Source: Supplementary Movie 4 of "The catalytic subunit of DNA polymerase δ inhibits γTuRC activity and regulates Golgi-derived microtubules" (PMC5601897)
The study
PolD1 is the catalytic subunit of DNA polymerase δ. The authors ask whether it also acts on γ-tubulin ring complexes, which start microtubule growth, and whether changing its level affects microtubules, the Golgi and cell movement in cultured human cells.

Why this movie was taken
It is the PolD1-depleted half of a pair; Supplementary Movie 3 shows cells given a control siRNA. hTERT-RPE1 cells transfected with a PolD1 siRNA were grown to a confluent layer, serum-starved for 24 h, scratched with a pipette tip and returned to medium with 10% serum (as described in the methods for wound-healing assays). Single phase-contrast view with no fluorescent marker; the cell-free strip is the scratch. The clock is in h:min, from 00:00 to 19:40. The movie legend says one frame every 5 min for 20 h, which fits the clock and frame count; the methods say every 10 min. Playback 15 frames/s. Stated scale bar 20 µm.

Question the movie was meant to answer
How do cells depleted of PolD1 behave at a scratch wound over about 20 h, compared with control cells?

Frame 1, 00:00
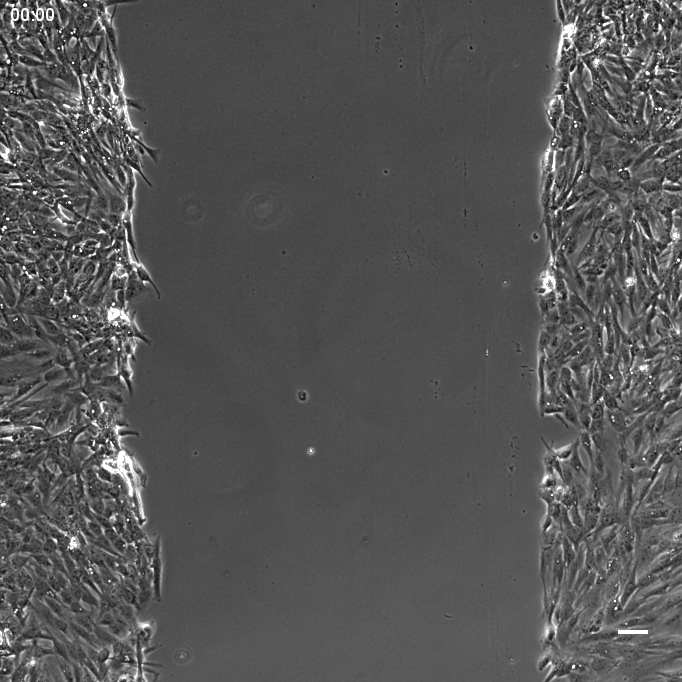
These are hTERT-RPE1 cells, immortalised human retinal pigment epithelial cells, in two confluent sheets that have just lost the neighbours between them. In such sheets, losing contact on one side normally makes border cells push actin-driven lamellipodia into the free space, grip the substrate and pull forward, while cells behind follow. Microtubules support this: in other work on RPE1 cells, those growing from the Golgi help aim membrane traffic at the leading edge and keep the cell polarised. γ-Tubulin ring complexes start these microtubules, and the experiment asks whether depleting PolD1, a possible regulator of the complexes, alters movement into the wound. Depletion could also slow DNA replication, so cell supply is a second possible influence, though serum starvation should have left most cells quiescent at the start.

At time zero the sheets are dense, with spindle-shaped cells packed side by side, and no cell has entered the gap, about 270 µm wide by the stated bar. The margins are phase-bright, probably where the tip left cells retracted, piled up or damaged. A few border cells already extend thin, pointed processes, which could be early protrusions or remnants of torn attachments; broad lamellipodia are not evident. Phase contrast shows neither microtubules nor Golgi, so only behaviour can be read.

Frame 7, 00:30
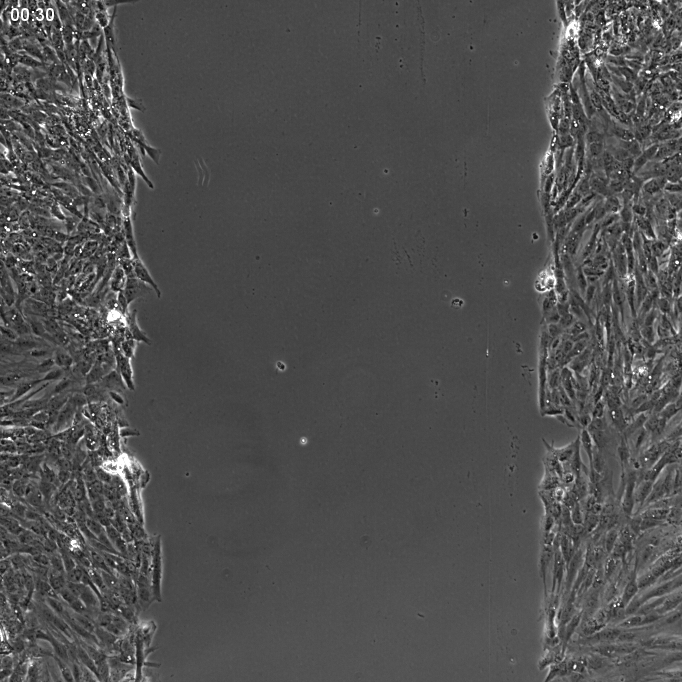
The border cells are mainly settling back onto the substrate rather than migrating: after half an hour neither front has advanced measurably. The phase-bright rims along both margins have dulled in places. Near the notch in the margin opposite the scale-bar-free sheet's bright clumps, piled, refractile cells now look flatter and darker. This probably reflects retracted cells re-adhering and spreading as they rebuild actin and focal adhesions, although a slight focus change could dim the halos too.

The pointed processes keep almost the same positions and lengths, with at most slight broadening at a few tips. That makes them more likely to be surviving attachments than growing protrusions, and broad lamellipodia are still not evident. One bright clump on the margin has become a rounded, knobbly body, perhaps damaged cells detaching; nothing identifies it as a division.

A lag like this is common in scratched sheets while cells recover and polarise, so it cannot yet be attributed to PolD1 loss.

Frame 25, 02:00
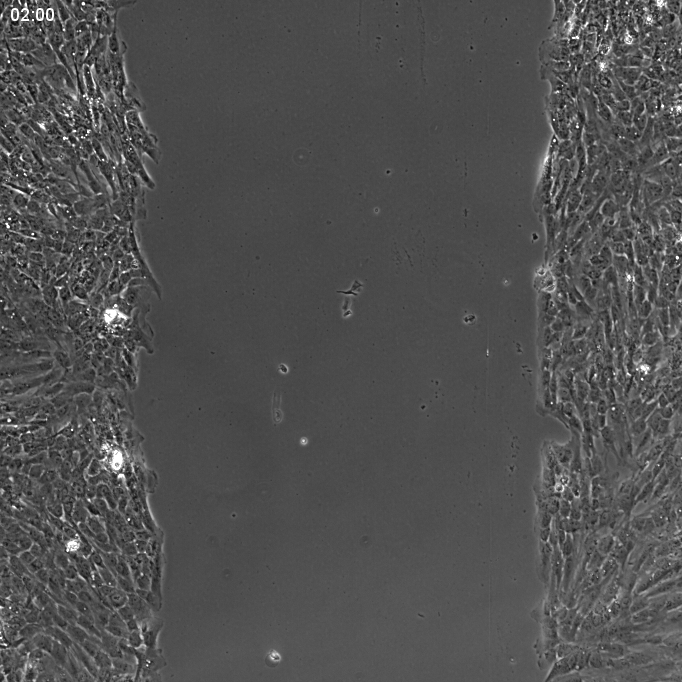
The border cells have moved from recovery into protrusion, pushing thin, flat lamellipodia onto the bare substrate along parts of both margins. Beside the upper bright clump, a pointed process began to widen at about 01:15 and became a broad, ruffled-looking fan. Concave stretches of the margin have filled with pale lamellae, and the spiky corner of the opposite notch has smoothed into a curve. This is probably Rac-type signalling driving Arp2/3-branched actin growth, helped by the returned serum, though phase contrast cannot identify the pathway.

Some pointed processes therefore served as footholds for new protrusions, so the earlier view of them as merely surviving attachments was too narrow; one long process has still barely moved.

The edge gains are local: only about 1–3 µm over most of the margin, reaching roughly 7–9 µm at the fans and in the notch. They come mostly from spreading, with cell bodies hardly following. Within the sheets many cells now look flatter and more polygonal, and the piles are shrinking. Protrusion can thus start after PolD1 siRNA; whether it becomes sustained, directed migration remains open.

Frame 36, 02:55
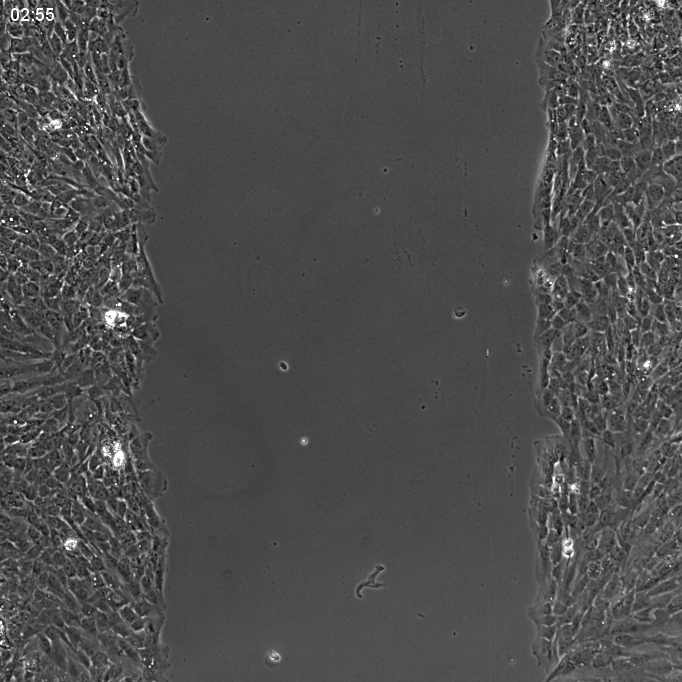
The border cells keep protruding and the gain is spreading along both fronts, yet it is only about 2–5 µm in most places. The exceptions are local: beside the lower bright clump, a cell has pushed out a rounded lamella, and the notch, where the edge gained up to about 13 µm, has become shallower as cells spread across its floor and lip, probably by actin-driven crawling from both sides. The long process has still barely advanced. The knobbly body on the margin has flattened and gained a thin skirt, which argues against the earlier idea of damaged cells detaching.

Just behind the front below the notch, one cell narrowed at about 02:30, rounded by 02:45 and is now a bright doublet, most likely a division at cytokinesis, though blebbing death is not excluded. Quiescent cells normally need many hours after serum return to reach mitosis, so this one had probably already replicated much or all of its DNA. It therefore says little about replication without PolD1, or about how completely this cell was depleted.

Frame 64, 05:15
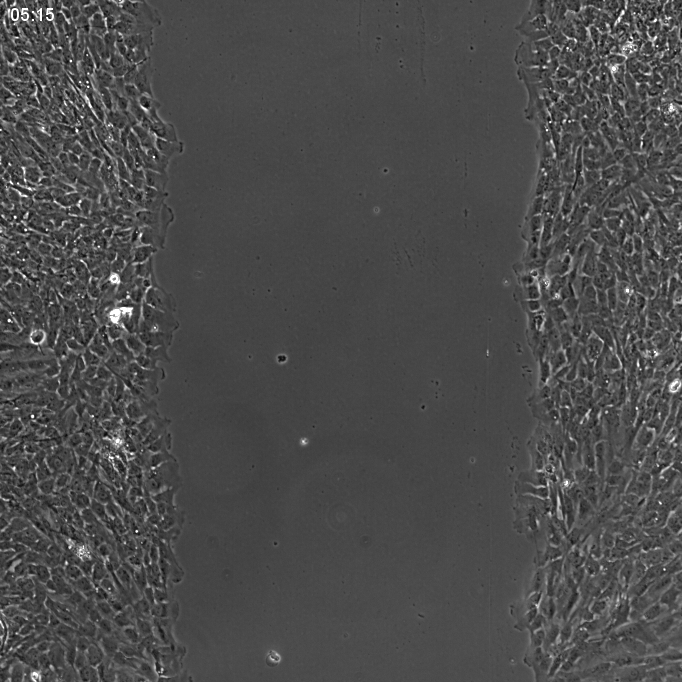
Both fronts have turned scattered protrusion into slow, steadier advance: most border stretches gained about 7–13 µm in 2 h 20 min, leaving roughly nine-tenths of the gap open. Lamellae now line nearly the whole margin, the notch has largely filled, and the long process was absorbed as neighbouring cells drew level. The cells are probably cycling through actin protrusion and adhesion, with neighbours still held together. Yet the upper bright clump just behind the front barely moved while the edge drew away, suggesting the front rows are mostly stretching rather than the sheet being towed, unless the clump only rests on top. A straight stretch opposite, where elongated cells lie parallel to the edge, advances least.

The bright doublet had flattened away by 03:20, supporting division over death. Beside the upper clump, by contrast, a bright, granular, blebbing body appeared at about 03:05 and condensed into a small round body that has not respread two hours later, probably a dying cell. Rounded cells in both sheets at 05:15 are probably in mitosis. Slow closure alone does not point to PolD1 loss: control cells in Movie 3 have also left almost nine-tenths of their gap open at this time, so much of the delay is probably recovery.

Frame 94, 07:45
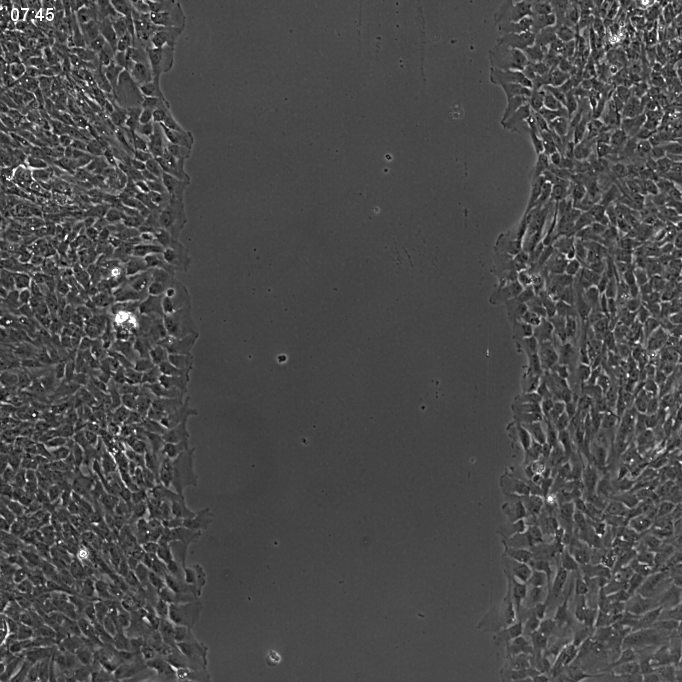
The front rows are now moving as well as stretching: most border stretches gained about 8–16 µm in 2.5 h, somewhat faster than before, leaving roughly four-fifths of the gap open. Cell bodies now sit farther forward behind broad lamellae, probably because adhesion and actomyosin contraction are pulling them after the protrusions. The upper bright clump has shifted only a few micrometres, so movement still seems to fade quickly behind the edge, if the clump is attached.

The opposite front is becoming uneven. Cells above and below the straight stretch advance as lobes, while the elongated cells between them hardly move and now line a smooth bay. They may be held by a shared contractile actin cable or simply aligned along the edge without forward lamellipodia; phase contrast cannot decide.

The rounded cells of 05:15 flattened by about 05:45. The one in the clump-bearing sheet first split into a clear doublet at 05:30, so it divided. Another sheet cell rounded and formed a bright doublet by 06:05, then respread by 06:30, also a division. Some cells therefore still divide after siRNA treatment, although their individual PolD1 levels are unknown.

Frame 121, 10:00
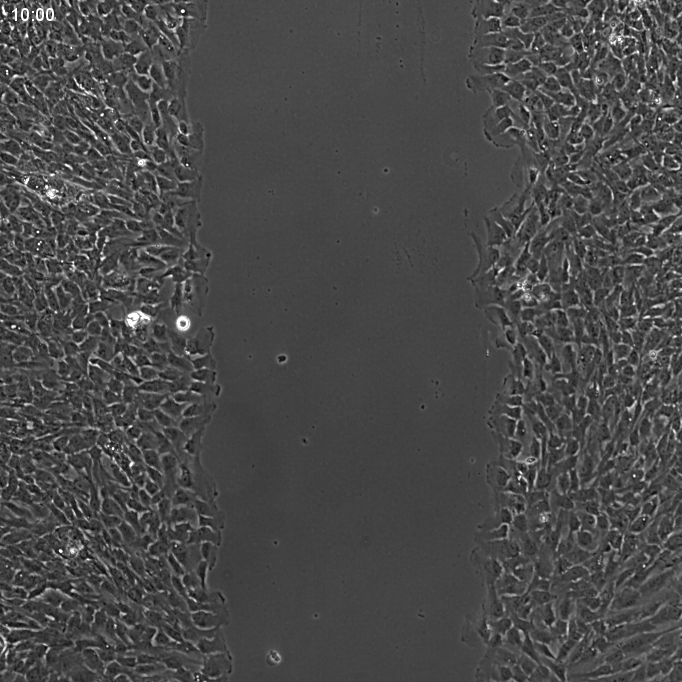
The advance has begun to reach deeper into the sheets: cells behind the border now travel with it. The upper bright clump moved about 7 µm toward the wound, a little over half the 12–13 µm gained by the edge in front of it. Unless it crawled independently, movement now fades less steeply behind the front than before. Follower cells are probably crawling and being pulled through cell junctions. Most border stretches gained about 8–17 µm in 2 h 15 min, a slightly faster pace than before, leaving roughly 70% of the gap open.

The opposite bay has narrowed to a notch as its flanking lobes advanced. Some formerly edge-parallel cells below it now fan forward with lamellae, and another lamella enters the bay. Any restraining actin cable was therefore not lasting; reorientation alone could explain this.

Near the clump, a border cell narrowed by 09:40 and has been round since about 09:50, probably entering mitosis, though detachment or death remains possible. Its lost spread area leaves the edge locally recessed. Another cell turned compact and bright at about 08:10 and has since shrunk to roughly half that size without dividing, which suggests death rather than delayed mitosis.

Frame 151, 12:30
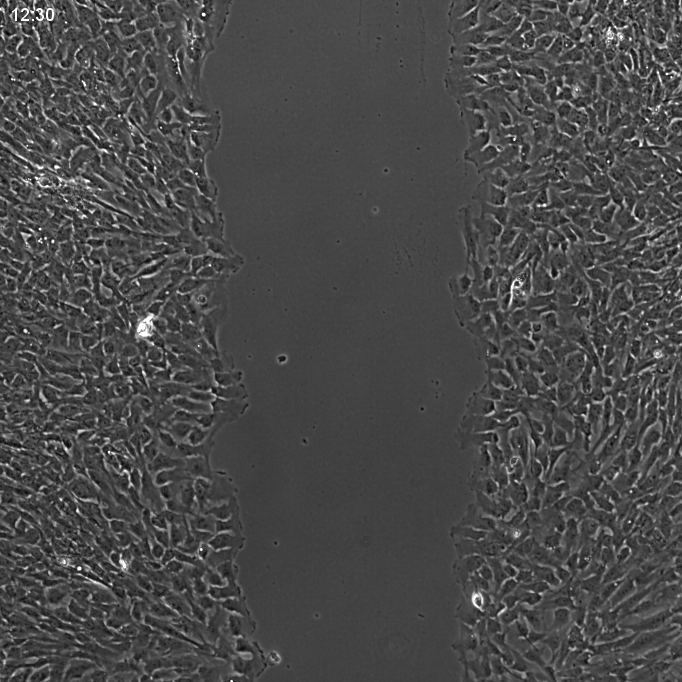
The two sheets now close the wound at a steady pace. Most border stretches gained about 10–18 µm in 2.5 h, leaving nearly 60% of the gap open. The opposite notch gained most, roughly 30 µm, as cells from both lobes and its floor filled it, so edge-parallel cells there were not permanently stalled.

Above the bright clump, the border has formed a blunt tip led by a few cells, and elongated cells behind converge on it. Pulling through junctions and crawling along shared axes could both align them, so some multicellular polarity persists. The clump shifted about 6 µm by 10:50, then stalled while its edge advanced, so follower movement is intermittent.

The rounded border cell became a doublet at 10:15 and flattened by 10:50, supporting division; lamellae then filled its recess. Another front-row cell opposite rounded at about 10:45, split into a doublet by 11:05 and respread, so it divided too, and one is bright there now, probably also mitotic. Control cells in Movie 3 have already closed more than half their gap at this time, so this steady pace is slower than theirs, although it is one field against another.

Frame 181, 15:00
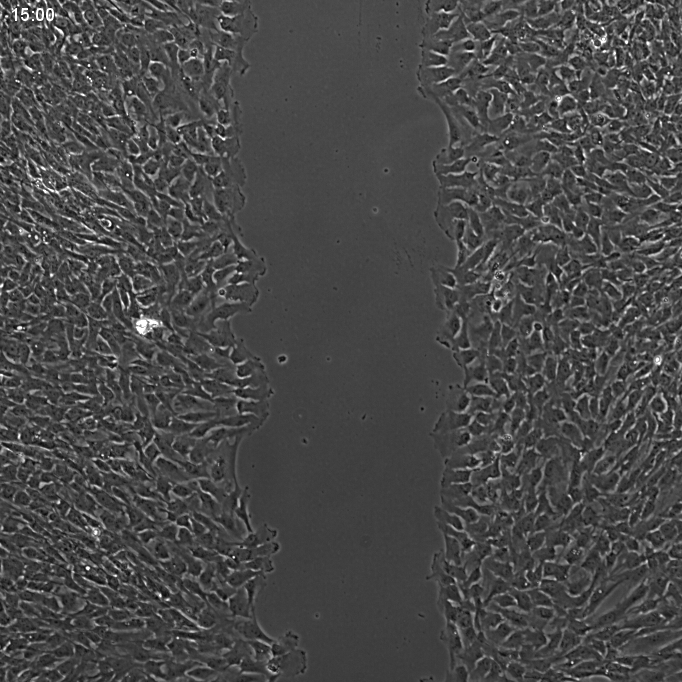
The two sheets are closing somewhat faster, and cells at both fronts take turns leading. Most border stretches gained about 10–25 µm in 2.5 h, leaving just under half the gap open. At the lowest part of the clump-bearing margin, cells reached a small, bright round body lying on the substrate and fanned out into a broad lamella over 25 µm farther forward, while the earlier blunt tip lost much of its lead as neighbours drew level.

Smooth concave arcs formed between advancing lobes on both fronts, with cells stretched along the edge. Flanking leaders probably pull them through junctions, perhaps aided by an actin cable. Elongated edge cells opposite were bypassed by lamellae and tilted inward by 15:00, so this state remains reversible.

The upper bright clump stayed put while its edge advanced about 20 µm, whereas a granular, perhaps dying, cluster opposite moved roughly 13 µm with its front. The clump is therefore a poor gauge of follower movement.

The bright cell of 12:30 split into a doublet at 12:40 and flattened by 13:20; another, deeper in the same sheet, rounded by 13:05, became a doublet at 13:15 and respread by 13:45. Both divided.

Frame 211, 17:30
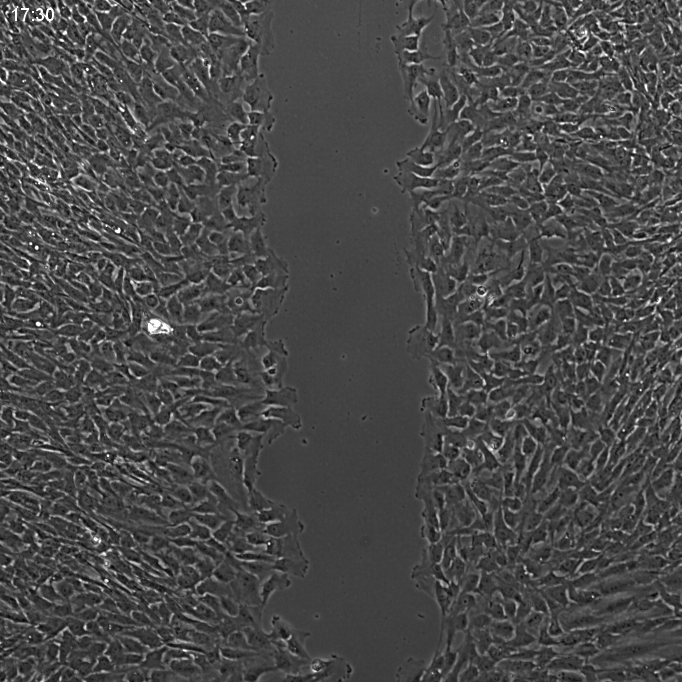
The two sheets keep closing at about the same pace: most border stretches gained roughly 10–22 µm in 2.5 h, leaving about a third of the gap open. At the lowest part of the wound, a projecting leader group has come within roughly 30–35 µm of a lamella newly extended from the opposite side. Nearby, edge-stretched cells scarcely advanced, so leading is still patchy.

Beside the uppermost opposite front, leader cells have pulled ahead of their followers, leaving an apparent opening between them by 17:05. Protrusive traction probably outstripped junctions there, though a very thin lamella could span it. Lower down, elongated followers line up behind a blunt leading tip, so cohesion and shared orientation persist elsewhere. The long concave arc held until about 16:15, then cells partly filled it, again suggesting a reversible edge state.

The fronts handle two small bodies differently. The bright round one reached earlier has been carried about 30 µm forward with the lowest leader cells, so it is probably stuck to or taken up by one of them. A dark one near the upper clump was overrun by lamellae and then shifted about 7 µm back toward the sheet, perhaps by rearward actin flow. The upper clump crept about 8 µm forward again. Control cells in Movie 3 have only about a tenth of their gap left at this time, so closure here lags clearly behind that control field.

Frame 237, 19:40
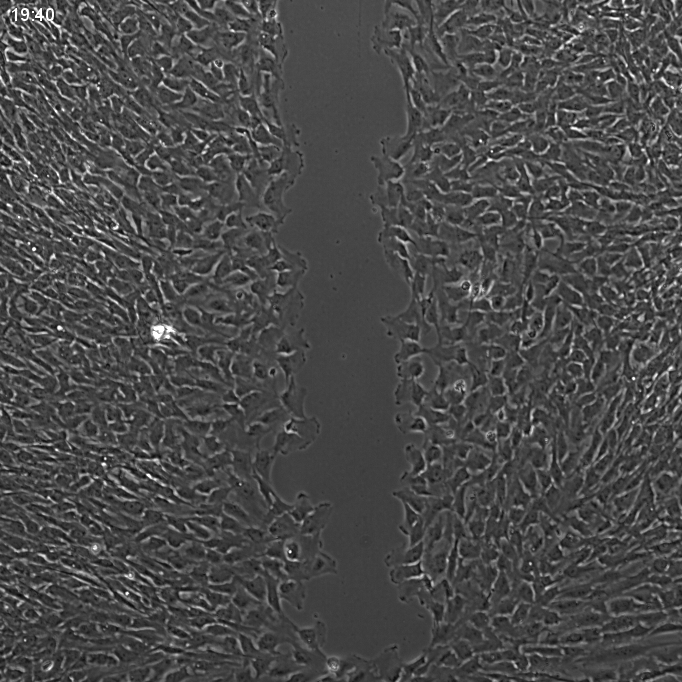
The two sheets have now joined at the lowest part of the wound, while the rest is still open. Opposing lamellae there were still over 10 µm apart at 18:35, first touched at about 19:00 and formed a continuous bridge by 19:10, leaving a rounded end to the gap; contact would normally stop local protrusion and let junctions form, though phase contrast cannot show junctions. Elsewhere most border stretches gained roughly 9–18 µm, leaving just over a fifth of the original width.

Leading stays patchy. Lobes beside the bay in the clump-bearing front advanced farther than its smooth floor, where spindle cells lie nearly parallel to the edge, probably stretched between them. Opposite, the opening behind the upper leaders is no longer evident, so cohesion was probably restored or never fully lost. The dark body near the upper clump stayed put as its border moved past, while the bright round body rode about 10 µm farther forward with the lowest leaders.

Over 20 h, cells given PolD1 siRNA protruded, divided and migrated collectively, averaging about 5 µm/h per front. Depletion therefore did not abolish closure, but control sheets in Movie 3 started from a slightly wider gap and have closed almost completely by now, so migration into this wound was slower.

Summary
RPE1 cells close a scratch by pushing lamellipodia over bare substrate, adhering, pulling their bodies forward and drawing neighbours along through junctions; Golgi-derived microtubules support cell polarity and motility (PMC4639703), but phase contrast shows neither structure. At 00:00 the two sheets had dense, bright margins. Border cells mostly re-adhered by 00:30, then extended lamellae by about 01:15–02:55 with little body movement. By 05:15 only about a tenth of the gap was closed. Cell bodies followed visibly by 07:45, and about 30% was closed at 10:00, just over half at 15:00 and 78% at 19:40. Opposing lamellae met only at the lowest part of the wound, at about 19:00. Leadership kept changing between neighbouring groups. Scattered cells rounded, split into doublets and respread, so they divided; at least one other condensed without respreading and probably died.

The stated bar gives about 5 µm/h per front over the whole movie. It also makes rounded mitotic cells only about 10 µm across, halo included, and the 02:55 dividing halves about 6 µm, implausibly small for RPE1, so true distances and speeds here and in my notes may be larger. The closed fractions, and the comparison with Movie 3, which has a bar of the same length, are unaffected.

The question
Taken with Movie 3, this movie answers it. Cells given PolD1 siRNA recover from the scratch, protrude, divide and migrate as cohesive sheets, but leave just over a fifth of the wound open after nearly 20 h, whereas control cells, starting from a gap about 9% wider, close almost all of theirs, leaving small holes. The two begin alike: 89% and 88% open at 05:15. They then part, to 80% against 75% open at 07:45, 45% against 29% at 15:00 and 33% against 10% at 17:30. From 05:15 to 15:00 each depleted front advanced about 5.9 µm/h and each control front about 8.6 µm/h by the same bar. What is lost is therefore the later gain in speed more than the ability to start. Direction may suffer too: by 12:30–15:00 control cells near both fronts point mostly into the wound, while depleted border cells show little overall preference. That fits weaker polarity, but one field per condition cannot separate it from differences in density or damage. Knockdown, microtubules and Golgi are not visible. Fewer divisions are an unlikely explanation, since I saw several clear ones here and found none in the control by the same search.

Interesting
Edge cells switch states. Smooth stretches with cells parallel to the margin, as at 07:45 and 15:00, later filled with lamellae, although a bay remains at 19:40. I am confident of the switching, but not of its cause: contractile actin cables, pulling by flanking leaders, or poor polarisation. Live actin and myosin imaging with laser cuts, in both siRNA conditions, would separate these.

Cells divide early, and more visibly than in the control. The 02:55 doublet appeared too soon for a quiescent cell to have replicated after serum return, suggesting incomplete arrest or release from G2. At least seven clear doublets form by 13:15; the control's crowded sheets may hide some. Division is fairly sure; its origin, and any link to PolD1, is a guess. A FUCCI cell-cycle reporter, EdU labelling and per-cell PolD1 staining would test it.

Alignment reaches deep, but less than in the control. Many cells well behind the clump-bearing front look polygonal at 07:45 but elongated, pointing obliquely toward the wound, by 19:40; the opposite sheet hardly aligns. In the control both sheets align deeply and strongly. Traction passed through junctions is plausible, crowding or local streaming possible; I am fairly sure of the pattern in these two fields. Nuclear tracking with traction microscopy, in several fields per condition, and α-catenin depletion could test it.

